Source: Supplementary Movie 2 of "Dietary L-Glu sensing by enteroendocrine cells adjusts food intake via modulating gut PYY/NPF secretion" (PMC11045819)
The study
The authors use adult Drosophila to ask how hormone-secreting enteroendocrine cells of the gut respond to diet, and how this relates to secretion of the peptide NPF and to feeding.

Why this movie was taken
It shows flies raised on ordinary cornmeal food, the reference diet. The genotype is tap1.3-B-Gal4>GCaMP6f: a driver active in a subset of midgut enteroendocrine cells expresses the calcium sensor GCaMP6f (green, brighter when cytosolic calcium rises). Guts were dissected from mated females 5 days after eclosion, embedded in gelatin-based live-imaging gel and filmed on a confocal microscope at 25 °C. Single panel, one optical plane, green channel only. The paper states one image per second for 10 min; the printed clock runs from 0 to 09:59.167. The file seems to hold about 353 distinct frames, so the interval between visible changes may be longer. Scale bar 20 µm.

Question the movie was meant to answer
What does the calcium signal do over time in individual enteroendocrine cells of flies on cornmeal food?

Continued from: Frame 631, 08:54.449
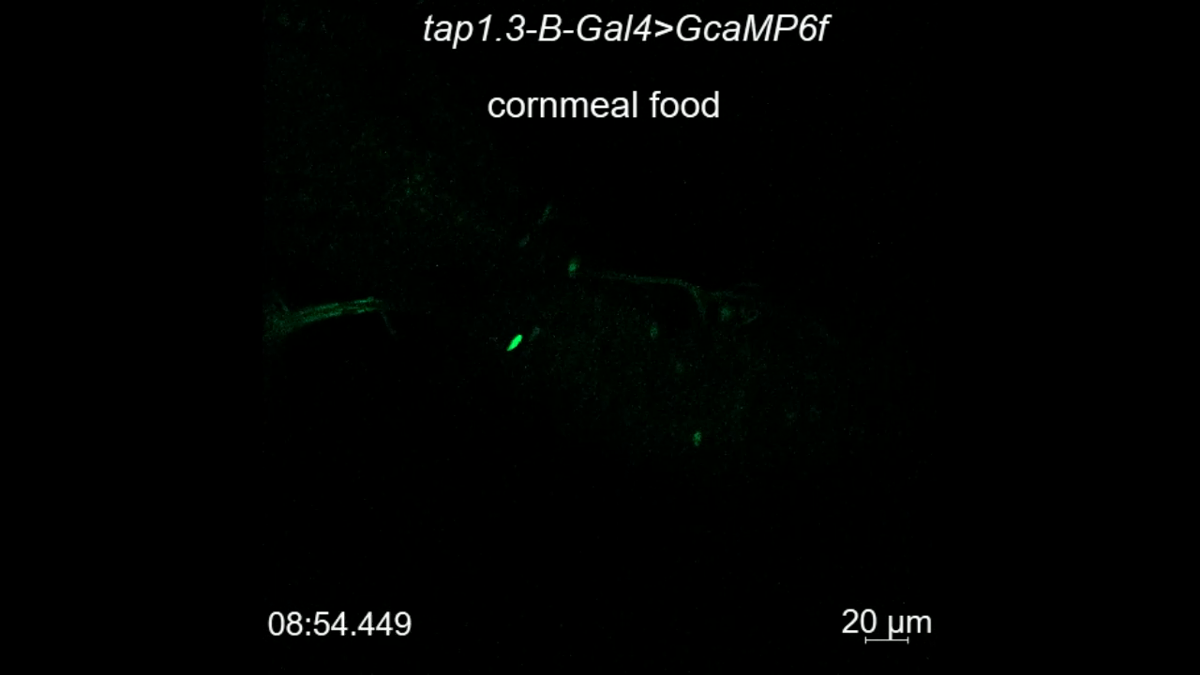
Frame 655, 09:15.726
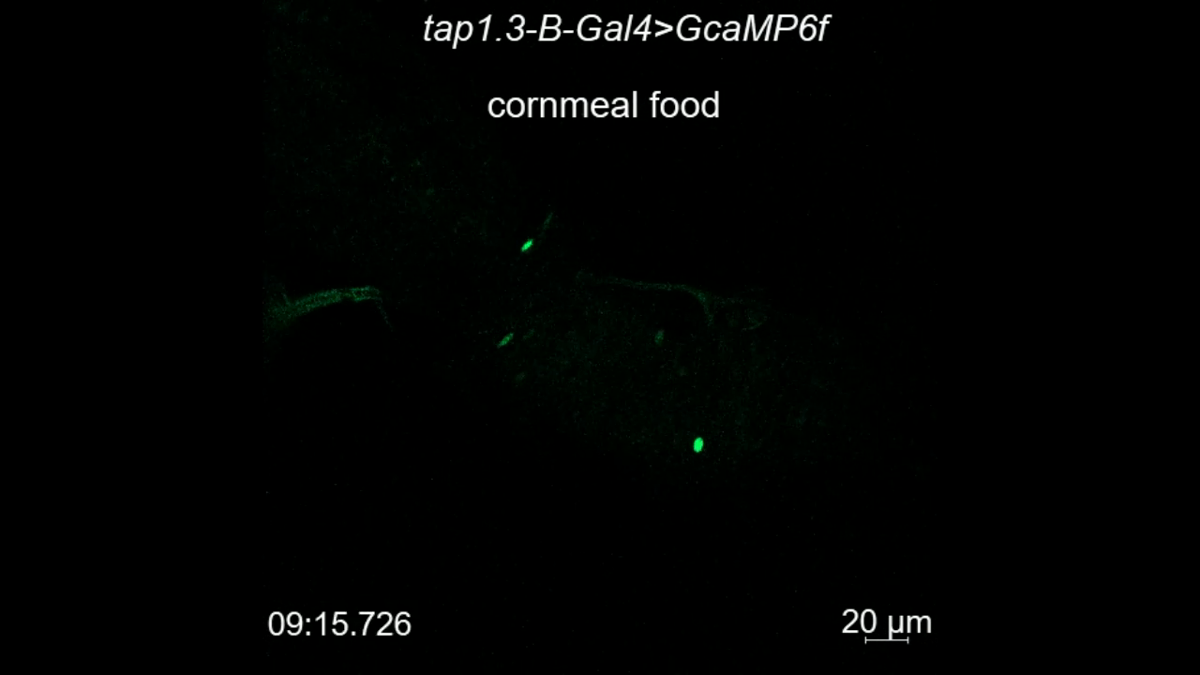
The lowest enteroendocrine cell fires again, and within one sample a gut-edge cell at the thin edge outline, about 45 µm from the distant pair, fires as well. The lowest is faint but in view until 09:05 and fully bright at 09:06; the edge cell is faint at 09:06 and fully bright at 09:08. Both rise with little movement and are still high at 09:15, so abrupt calcium entry or store release is likely in each. They lie about 125 µm apart, and the single cell and the pair do not join them, which argues against a wave spreading through the tissue. A shared stimulus acting on selected cells, or chance, could explain the timing. This edge cell flared at 01:46 and 05:53, so it is an infrequent repeat firer, and this is its strongest and most sustained rise.

The outer cell of the pair dims from about 09:00, before its later 4 µm shift, probably as pumps outpace supply. The strand-end cell fades by 09:05 with little movement, consistent with a small transient ending, though focus remains possible.

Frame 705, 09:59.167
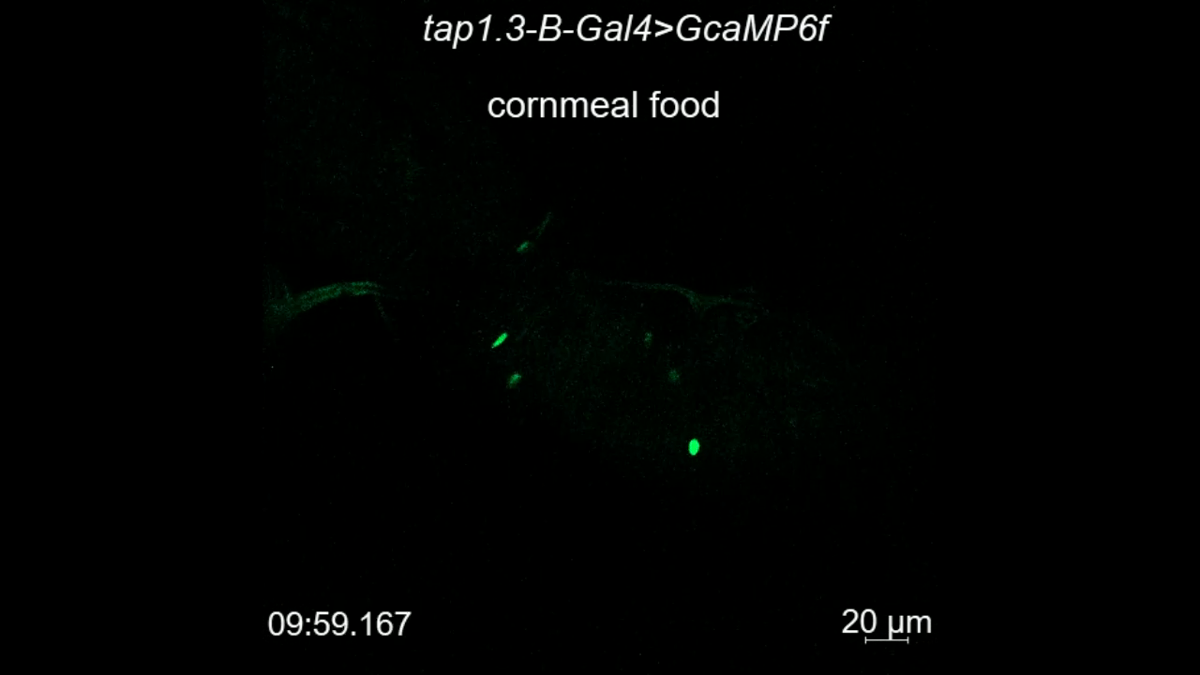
The movie ends with two enteroendocrine cells strongly active and others starting. The lowest cell dims to about half by 09:29, is fully bright again at 09:31 with little movement, and holds through 09:59, so calcium entry or store release again resumes before clearance is complete. The edge-outline cell that rose with it instead fades by about 09:27 while its adjoining strand stays visible. This fits calcium clearance and shows that their near-shared start did not commit them to a shared course.

The outer cell of the distant pair sinks to a weak level by 09:45, then flares at 09:48, about a minute after its last rise, while its partner stays faint. It is almost still during the flare, but an abrupt gut shift came about 3 s before, the fifth of its eight rises to follow one within 4 s. A cell about 20 µm from it appears in one sample at 09:55 in nearly still tissue and is brighter by 09:59, so a calcium rise is likely. One cell of the close pair brightens from 09:52, and the edge-outline cell begins to rise again in the last sample.

Over ten minutes on the cornmeal diet, a few cells fire repeatedly and strongly and several others weakly or rarely, irregularly and mostly independently. Whether diet sets this pattern, or how much NPF it releases, needs other data.

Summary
Enteroendocrine cells of this explanted midgut raise and clear cytosolic calcium repeatedly, without added stimulus or input from the brain. From other work, such rises trigger peptide release; GCaMP6f reports only the calcium.

The lowest cell is the most active. After an early sawtooth plateau it dims by 01:32, rises at 01:42 and 02:16, and stays mostly high until about 03:33. It rests until 04:48, then bursts from 04:50, 06:19, 07:18 and 09:06, and ends high. The outer cell of the distant pair is high at the start, then fires at 02:33, 03:15, 04:19, 05:48, 06:36, 08:18, 08:51 and 09:48. The single cell between them fires at 00:37, 06:37 and 08:00, and the edge-outline cell at 01:46, 05:53 and 09:08. Several fainter cells show small rises. Most rises are complete within one or two 1.7 s samples and falls take 10–30 s, probably as pumps outpace tapering entry or store release. The gut shifts abruptly every 30–60 s, probably by muscle contraction, so some faint appearances may be focus changes, but many faint cells rise and fade in still tissue.

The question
In individual cells, calcium fires in irregular, repeated bursts, often 10–45 s long, separated by rests of seconds to over a minute; two cells are very active, and about ten show at least one likely rise. Timing is mostly independent: the lowest cell is high alone at 02:51, the outer cell is high while the lowest is faint at 06:00, and both are high at 0 and 09:59. This matches other work, where midgut enteroendocrine cells show single-cell oscillations rather than the waves of enterocytes (PMC9450890). The rises at 04:50, 07:18 and 08:00, with little movement, are the clearest evidence. Many cells are elevated at the start and fade over the first 20 s, so the first half minute may carry a handling or imaging response.

The movie answers this clearly for three or four cells but only partly for the faint ones, because one moving optical plane can confuse calcium with focus. Saturation hides peak size. It is one gut, and cannot show diet dependence or NPF release.

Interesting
First, adjacent cells differ: the outer cell fires eight times, while its partner clearly joins only once, at 03:18, about 3 s later, and flares weakly alone at 01:07. They may be different endocrine subtypes with different excitability. I am confident of the difference, less so of its cause; staining for NPF, tachykinin and allatostatin C after imaging would test it.

Second, the lowest cell recharges before its calcium clears (around 00:35, 00:59, 02:43, 03:18, 06:32 and 09:31), so long plateaus may be merged pulses that prolong secretion. I am fairly sure of the partial dips, not of the mechanism. In companion movies of the same study, sharp pulses are not evident with SERCA knockdown and become broad and slow with PMCA knockdown, which fits store refilling and membrane pumps shaping each pulse; each is a single gut. Unsaturated, faster imaging with calcium-free saline could separate entry from release.

Third, contraction may help to trigger the outer cell: five of its eight rises (02:33, 05:48, 06:36, 08:51, 09:48) come within 4 s of an abrupt gut shift, more than chance would give (about 0.002), whereas none of the lowest cell's rises follows one so closely. Confidence is moderate in the timing and low in the cause, because most of the 14 shifts evoke nothing and I noticed the pattern only afterwards. Volumetric imaging with a calcium-insensitive reference, stopping contraction, and controlled stretch with or without Piezo would test this.

